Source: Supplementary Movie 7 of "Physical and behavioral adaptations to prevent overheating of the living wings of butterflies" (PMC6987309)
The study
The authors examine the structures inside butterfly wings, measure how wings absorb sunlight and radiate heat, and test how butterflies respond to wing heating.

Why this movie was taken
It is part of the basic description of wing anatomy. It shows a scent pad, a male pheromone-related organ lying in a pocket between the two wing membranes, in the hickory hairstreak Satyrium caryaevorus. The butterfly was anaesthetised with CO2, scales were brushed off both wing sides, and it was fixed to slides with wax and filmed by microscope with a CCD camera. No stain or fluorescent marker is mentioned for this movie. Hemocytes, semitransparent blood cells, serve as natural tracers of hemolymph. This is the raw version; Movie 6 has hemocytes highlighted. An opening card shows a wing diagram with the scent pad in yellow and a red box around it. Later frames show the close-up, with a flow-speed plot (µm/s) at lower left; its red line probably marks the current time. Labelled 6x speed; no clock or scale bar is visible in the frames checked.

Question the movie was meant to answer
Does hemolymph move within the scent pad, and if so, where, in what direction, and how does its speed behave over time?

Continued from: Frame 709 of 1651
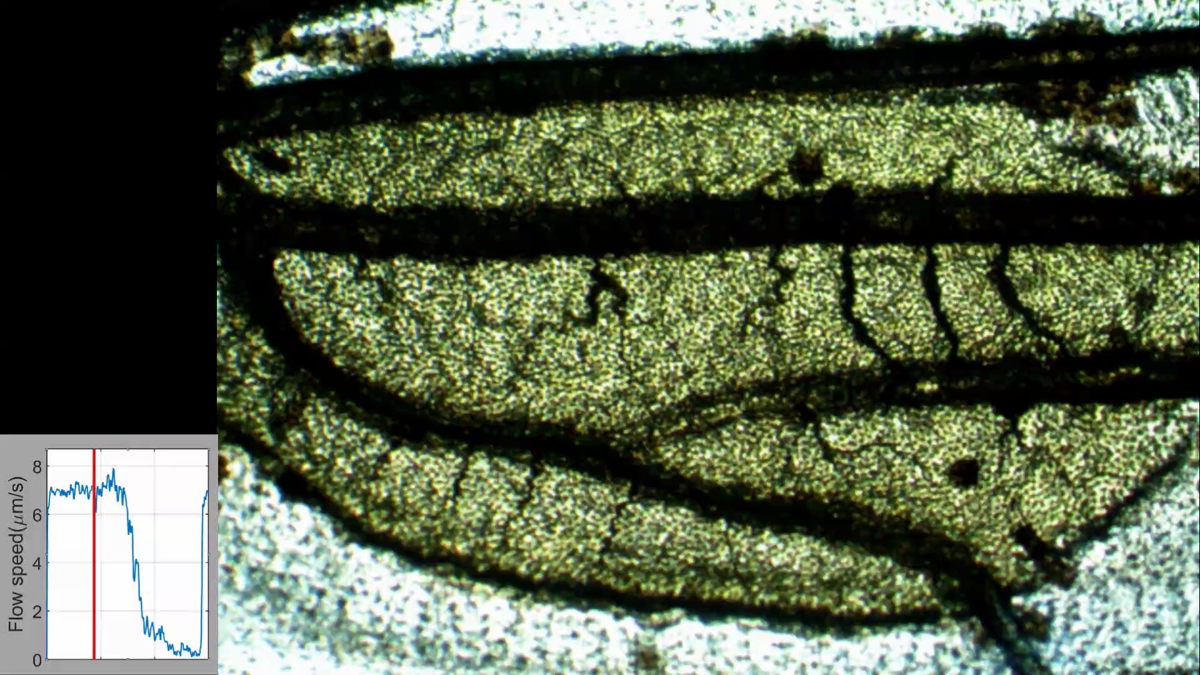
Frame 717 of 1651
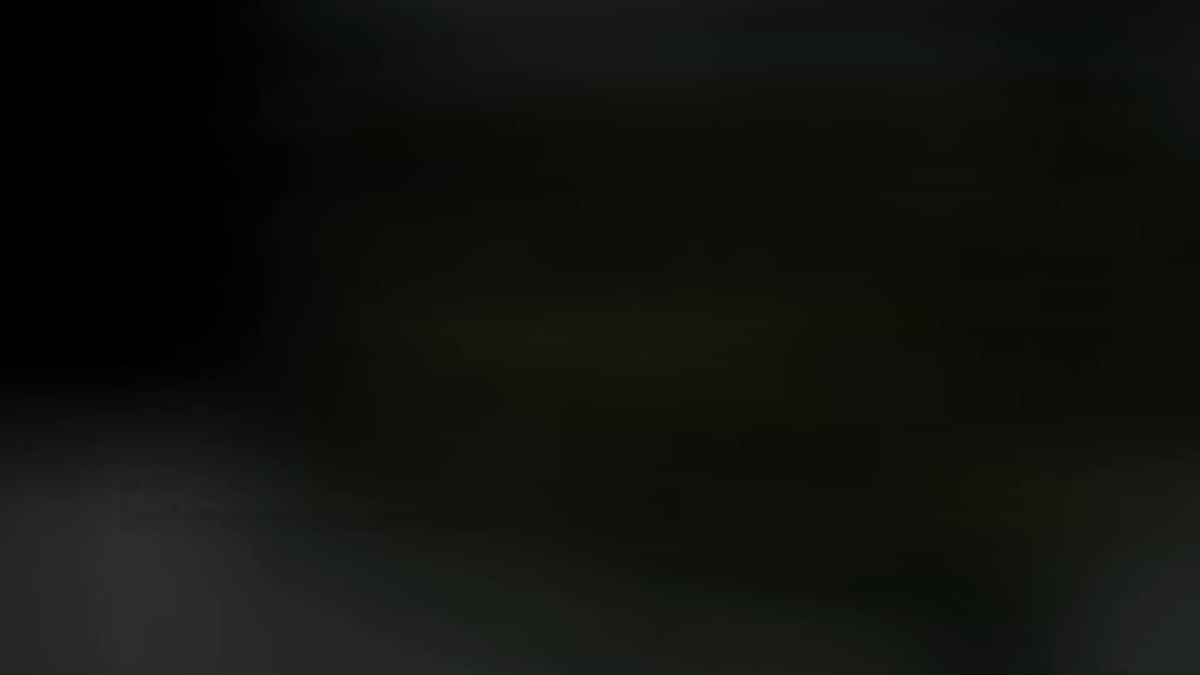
The scent pad cannot be read over this interval: veins, compartments, surrounding membrane and the speed plot all blur and darken together within a few frames. This is an editing fade, so it does not show hemolymph stopping or the tissue collapsing. The last readable state is a pad still perfused, with the trace close to 7 µm/s, hemocytes drifting toward the distal rear corner and veins at their usual width.

The fade arrives just as the time marker reaches the brief dip toward 6 µm/s. The dip had been drawn on the trace from the start, with the record running on smoothly beyond it, so the fade need not have caused it. The long decline, the near standstill and the rebound all lie later on the trace, so the footage so far has covered only the steady phase. Whether the tissue or veins change as flow fails is still untested.

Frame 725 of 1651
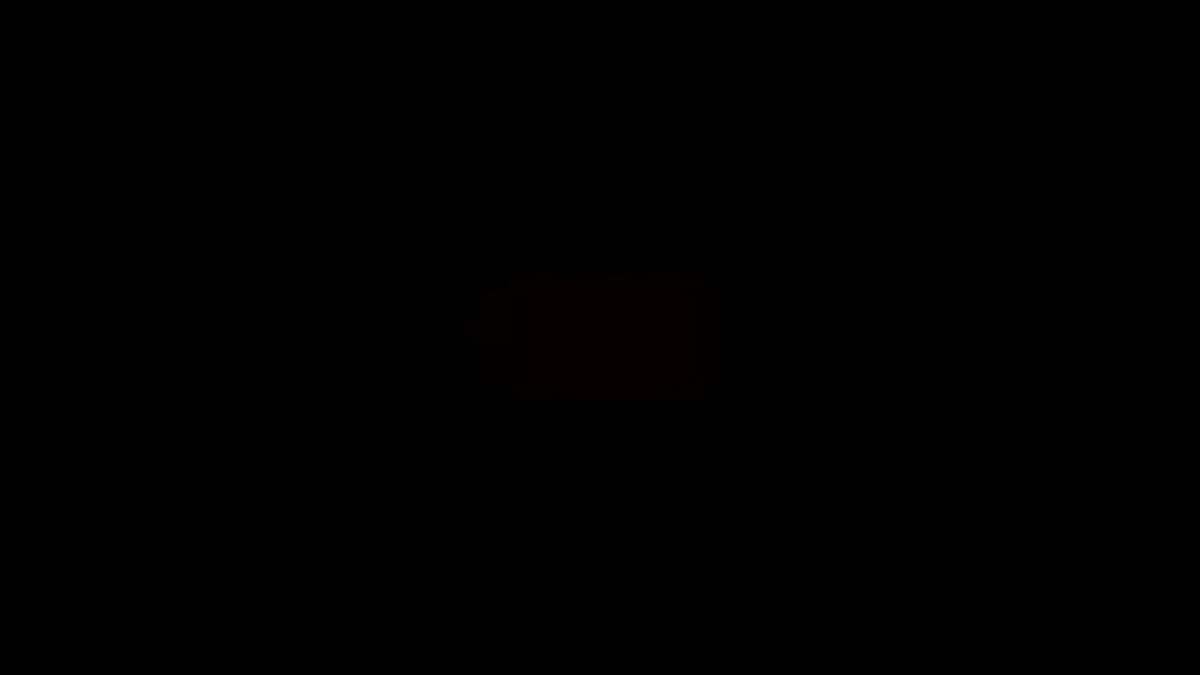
The scent pad is out of view, so its perfusion cannot be followed here: the last traces of tissue and veins vanish into black, and a faint, compact patch then begins to appear in their place. The patch has straight edges and matches no vein or compartment, so it is probably a caption or card fading in, not hemolymph or pad tissue.

The blackout is an edit in the presentation and says nothing about the pump. The pad's last readable state remains steady perfusion near 7 µm/s on the trace, and its behaviour during the long decline is still unseen.

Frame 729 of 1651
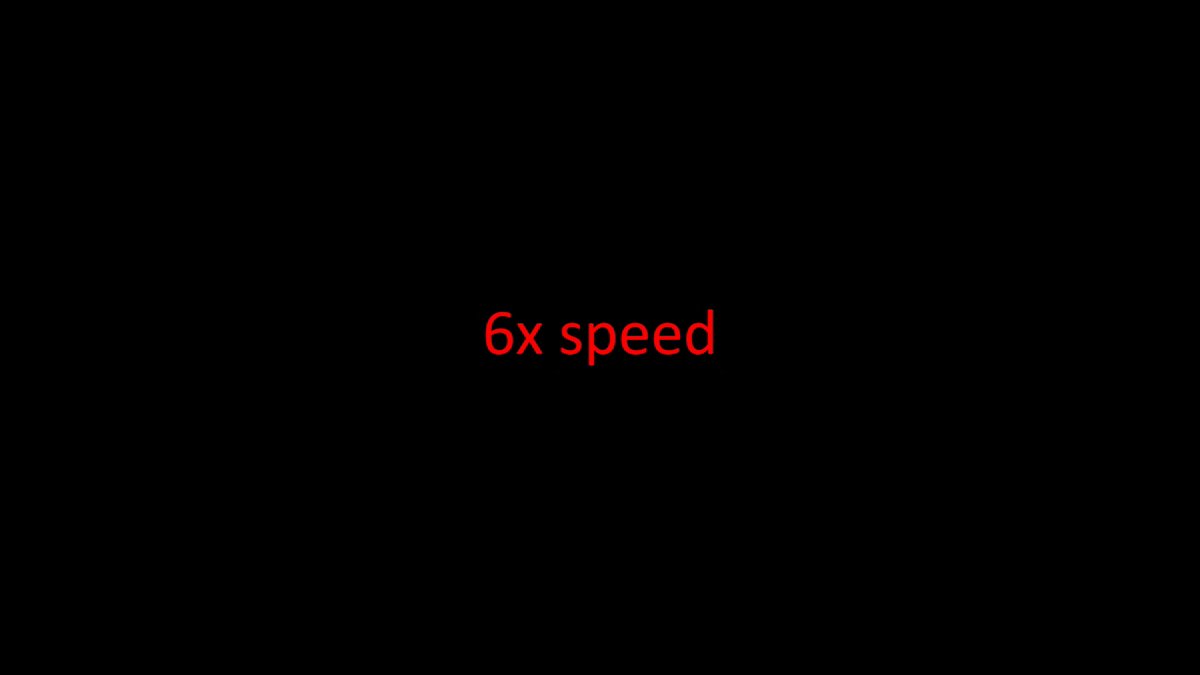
The scent pad is still out of view, so its hemolymph flow is unknown here; the faint patch has resolved into a card reading "6x speed".

Because the card comes after the first clip, it supports reading that clip as real time. Hemocytes there crossed the pad in roughly 20 seconds, so the plateau seen so far lasted long enough to replace much of the hemolymph in the tissue spaces. The blackout therefore probably marks only a change of playback rate. The time marker should show whether the faster footage continues the recording or restarts it. At the faster rate a hemocyte would cover much of the pad in a few seconds of viewing, so paths may be easier to see although single cells will jump between frames.

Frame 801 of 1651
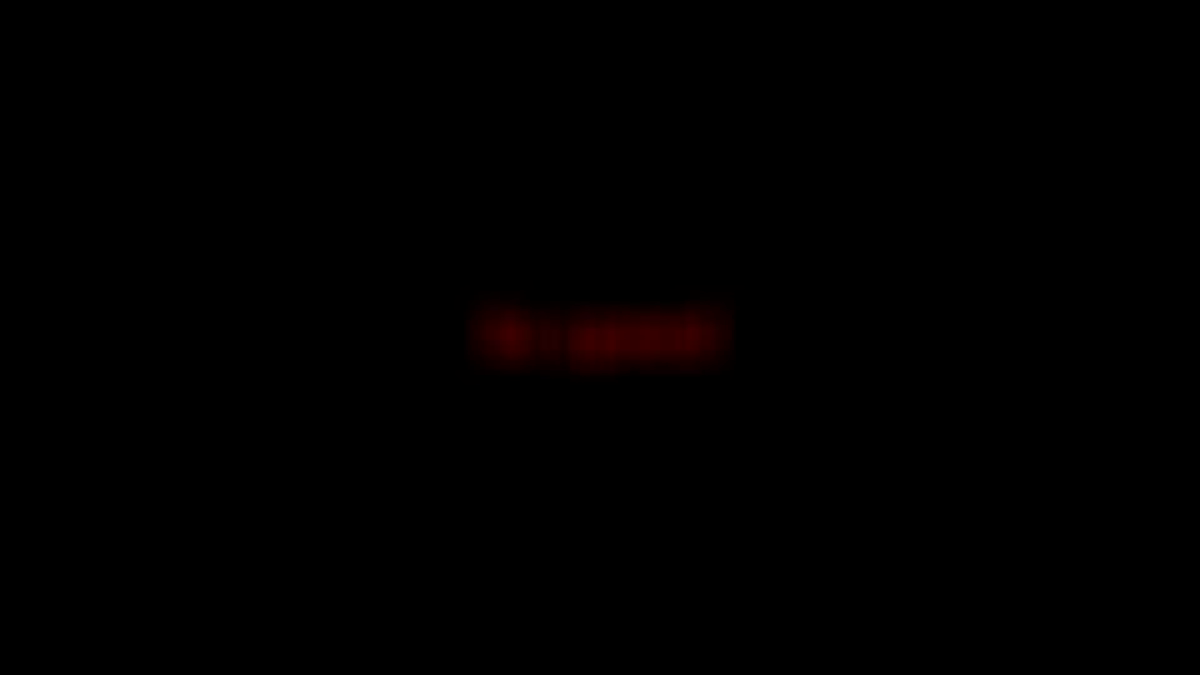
The scent pad remains out of view, so this interval says nothing about its hemolymph or pheromone tissue: the "6x speed" card is simply fading out, and its dimming is an editing transition, not a change in flow. The pad's last readable state is still steady perfusion, with no visible change in its veins.

The faster footage that should follow can test what sets the supply. If a pump does so, whether in the body or at the pad's outlet, hemocytes should slow in all compartments together while veins keep their shape. If a vein narrows or the pad tissue squeezes, that should be visible as flow declines, and perhaps in one compartment before the others. It can also show whether hemocytes ever drift back when flow fails.

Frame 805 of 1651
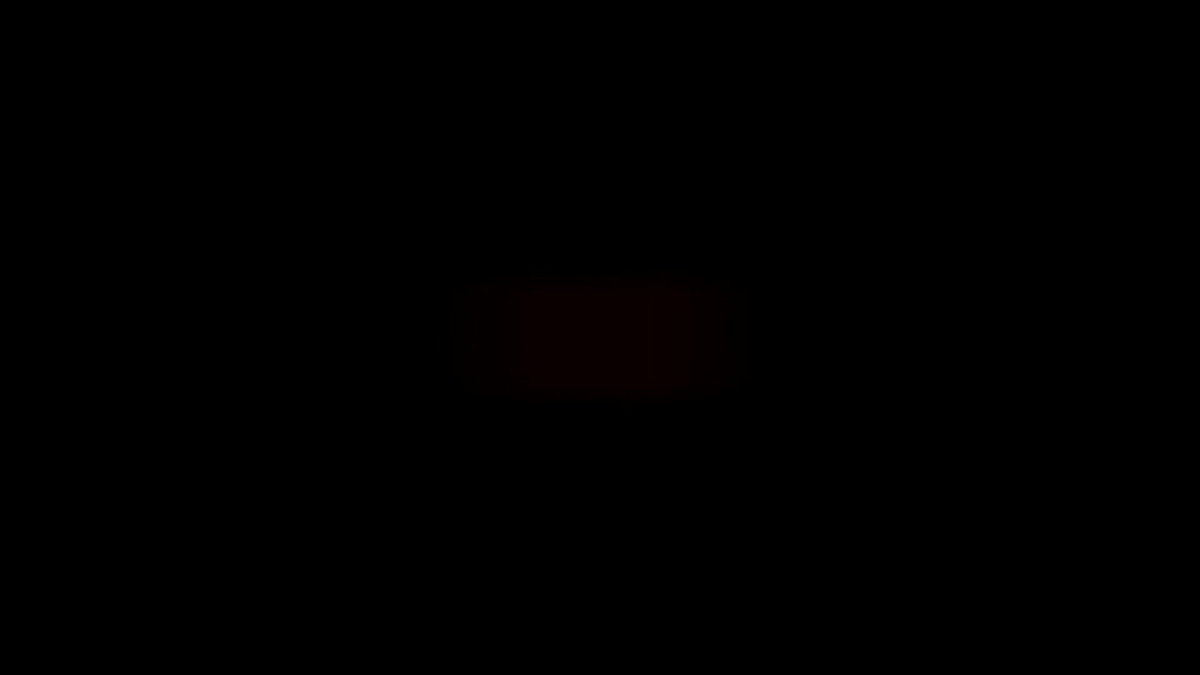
The scent pad is still out of view, and nothing about its hemolymph, veins or pheromone-related cells can be read here: only the last blurred trace of the speed card remains as it fades to black. The pad's last readable state is unchanged, with perfusion near 7 µm/s and veins at their usual width, and whether that flow continued while the card was shown is unknown.

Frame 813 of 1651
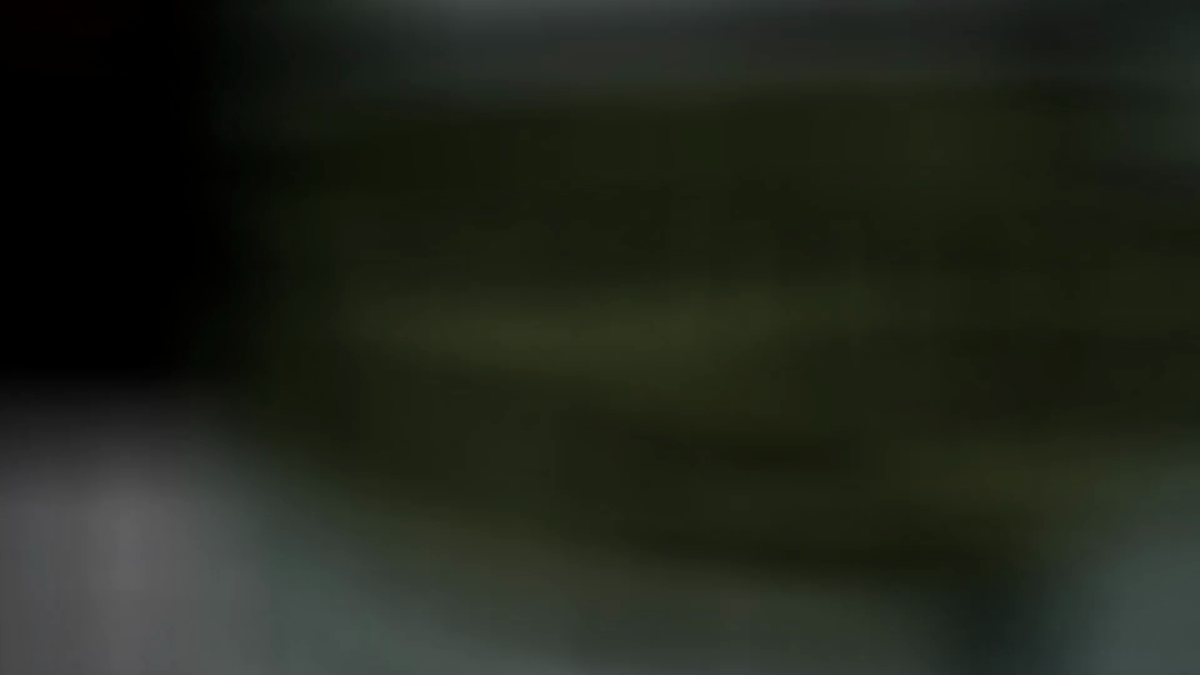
The scent pad is coming back into view, but only as a blurred outline, so its hemolymph flow still cannot be read. The broad, dense body of the pad lies between paler strips of wing membrane, with darker streaks running along it that are probably veins or compartment borders. The pad therefore shows no gross collapse or displacement across the break, although a small change in vein width or compartment shape would be hidden. The brightening is an editing fade, not hemolymph refilling the tissue.

The speed plot seems to be returning too, but its time marker is unreadable, so I cannot yet tell whether this faster footage continues from the dip toward 6 µm/s or restarts the plateau. That matters for the pump: a continuation would lead into the long decline, while a restart would only replay the steady phase. No hemocyte can be followed here.

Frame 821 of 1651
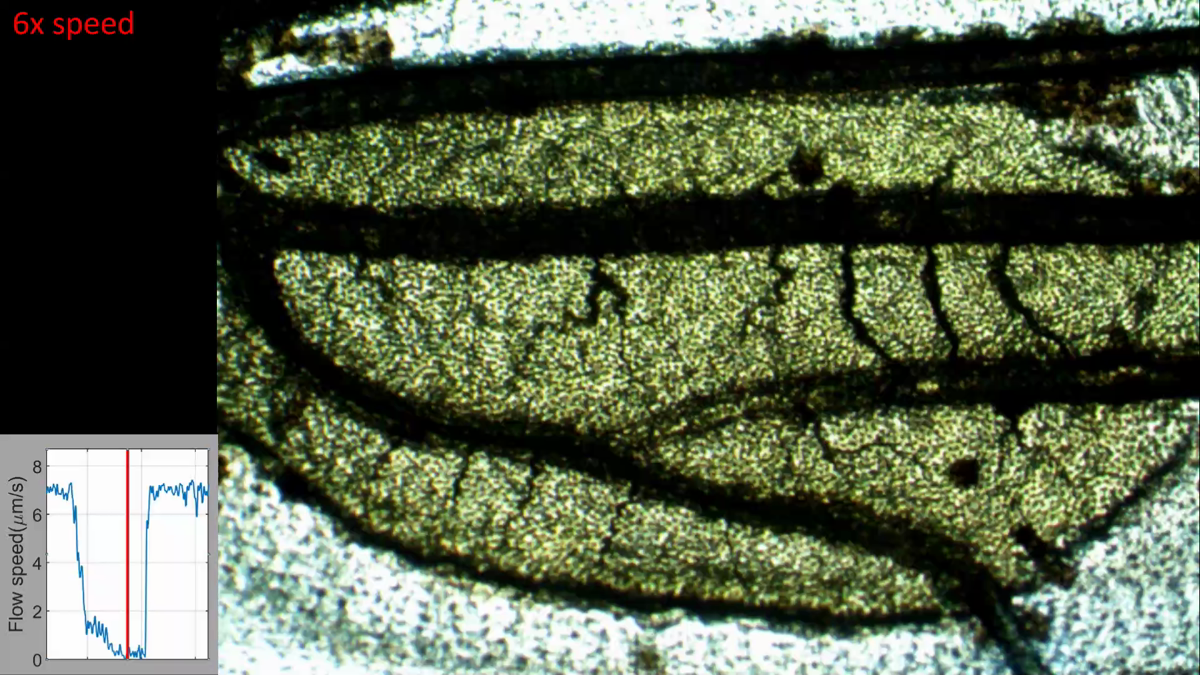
The scent pad's hemolymph is now almost at a standstill: the time marker sits in the near-zero trough of the speed trace, with the abrupt return to about 7 µm/s still ahead. The tissue agrees, since the compartments have lost the drifting flicker of hemocytes seen in the first clip. The faster clip therefore neither continues from the brief dip nor restarts the plateau, as I had expected, and the decline itself was not shown.

Compared with the perfused phase, the veins have no obvious narrowing and the compartments keep their outlines, so the pad probably still holds hemolymph rather than having drained. That favours a pump pausing over a vein being squeezed shut. The pump could be the wing heart that the authors report at the outlet of hairstreak pads, or one in the body; a closure outside this view would look similar. The trace drops steeply, then tails off slowly, perhaps as compliant walls release their last stored pressure or weak pumping persists.

While flow is stopped, pad cells would depend on diffusion for nutrients, but tracheae, if those threads are tracheae, could still bring oxygen.

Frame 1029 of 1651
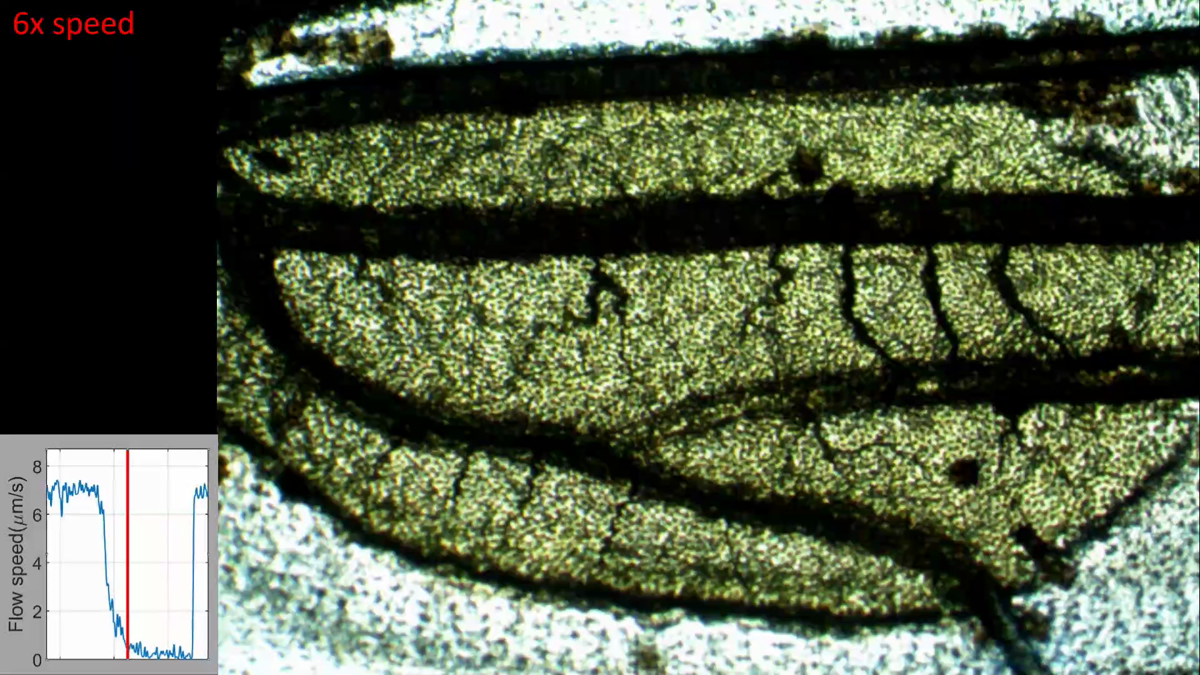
The scent pad's hemolymph supply switches on and off. Over this interval hemocytes start moving in nearly all compartments within about a second, drift outward and rearward to the distal rear corner as before, then slow and stop, while the trace rises to about 7 µm/s and collapses to about 0.5. Another restart is already drawn ahead. This corrects my earlier picture of one pause in otherwise steady perfusion. At 25 frames per second, full flow lasts about 33 seconds, and the next restart comes just over a minute after this one.

The fall takes about 8 seconds, through steps and a low tail. That fits a pump that starts suddenly, while compliant walls or weakening strokes release the last pressure. A wing heart at the outlet, reported in hairstreaks, would act on all compartments together, but no beat is resolved here and a pump in the body could do the same.

Veins keep their width, so squeezing is unsupported. The pad is not wholly unchanged, however: the front compartment passes about 3% more light as flow proceeds and returns when flow stops, while the membrane outside stays constant. It may fill and empty slightly. No hemocyte drifts backward as flow fails.

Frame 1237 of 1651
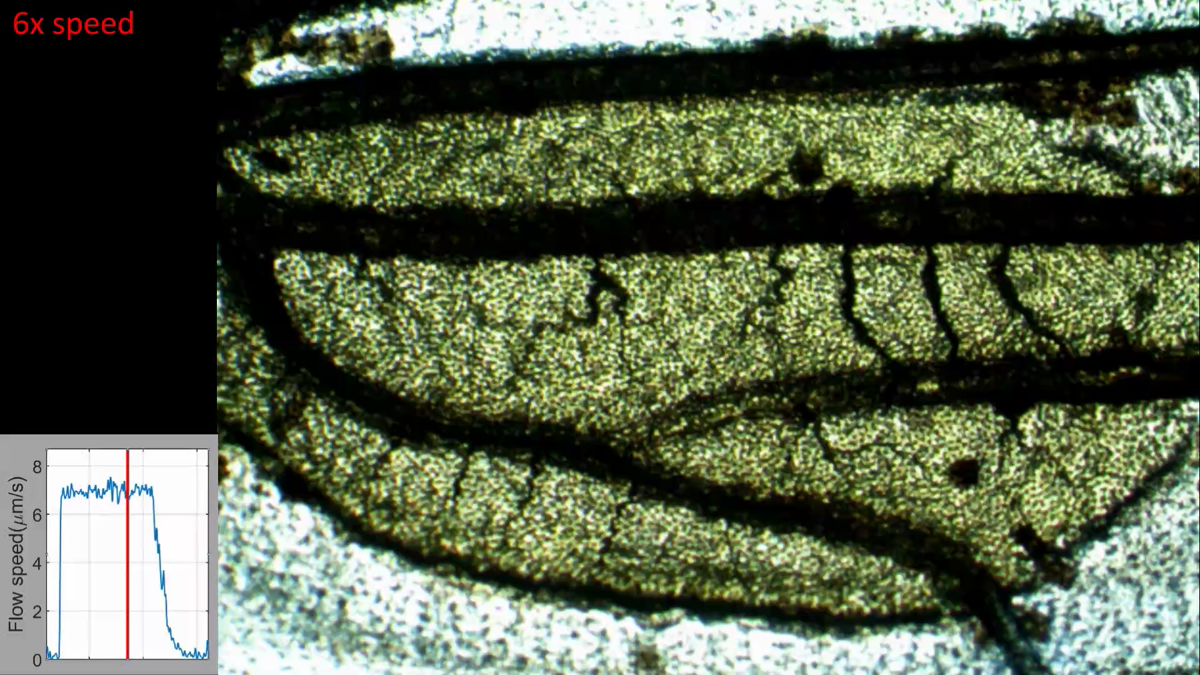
The scent pad's hemolymph stays almost still through the quiet phase, then restarts about midway through this interval and runs steadily at about 7 µm/s, with the next collapse already on the trace. At 25 frames per second the pause lasts about 25 seconds. Hemocytes are motionless in every compartment, then set off again in all of them within a second along the same converging paths. The repeat suggests a controller switching pumping on and off rather than random failure under CO2, though CO2 might alter the timing.

Flow reaches its plateau almost at once and without overshoot. A valve releasing built-up pressure might be expected to give a surge, so a pump switching on fits better. The veins again keep their width, and the front compartment again brightens slightly once flow resumes.

The stillness of the pause matters for reversal. In the painted lady, the authors show hemolymph flowing out and then back in a wing vein; here the pad tissue shows flow toward the outlet or none. Each bout lasts long enough for a hemocyte to cross the whole pad, so the fluid around the pheromone-related cells could be largely replaced every time.

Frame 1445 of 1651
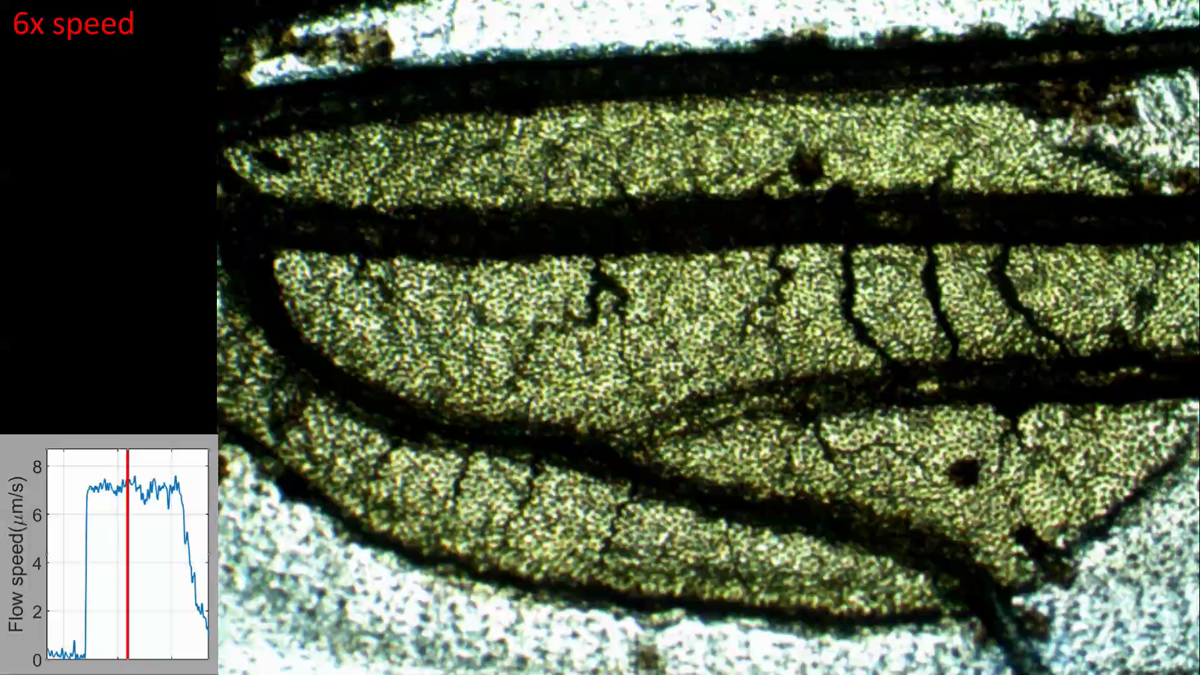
The scent pad's hemolymph completes another stop-and-start cycle: flow falls in steps from about 7 µm/s over some 8 seconds, lies almost still, then restarts abruptly and is again steady near 7. Hemocytes stop and start with the trace in every compartment and again head for the distal rear corner, with no backward drift in the pause. The veins keep their width; the front compartment dims as flow stops and brightens after the restart, so its slight change in light transmission follows perfusion.

The cycle is not clock-like. Once speed has fallen below about 1 µm/s, hemolymph waits roughly 16 seconds at 25 frames per second, against about 25 in the previous pause, yet returns to the same plateau. Pump strength therefore appears stereotyped while the resting time varies, as if a nervous or hormonal controller, possibly altered by CO2, decides when to switch modes. Recovery that does not depend on pause length also argues against pressure building up behind a valve.

The stepped declines, with another ahead on the trace, could reflect weakening or dropped beats of a pump, or averaging over few hemocytes.

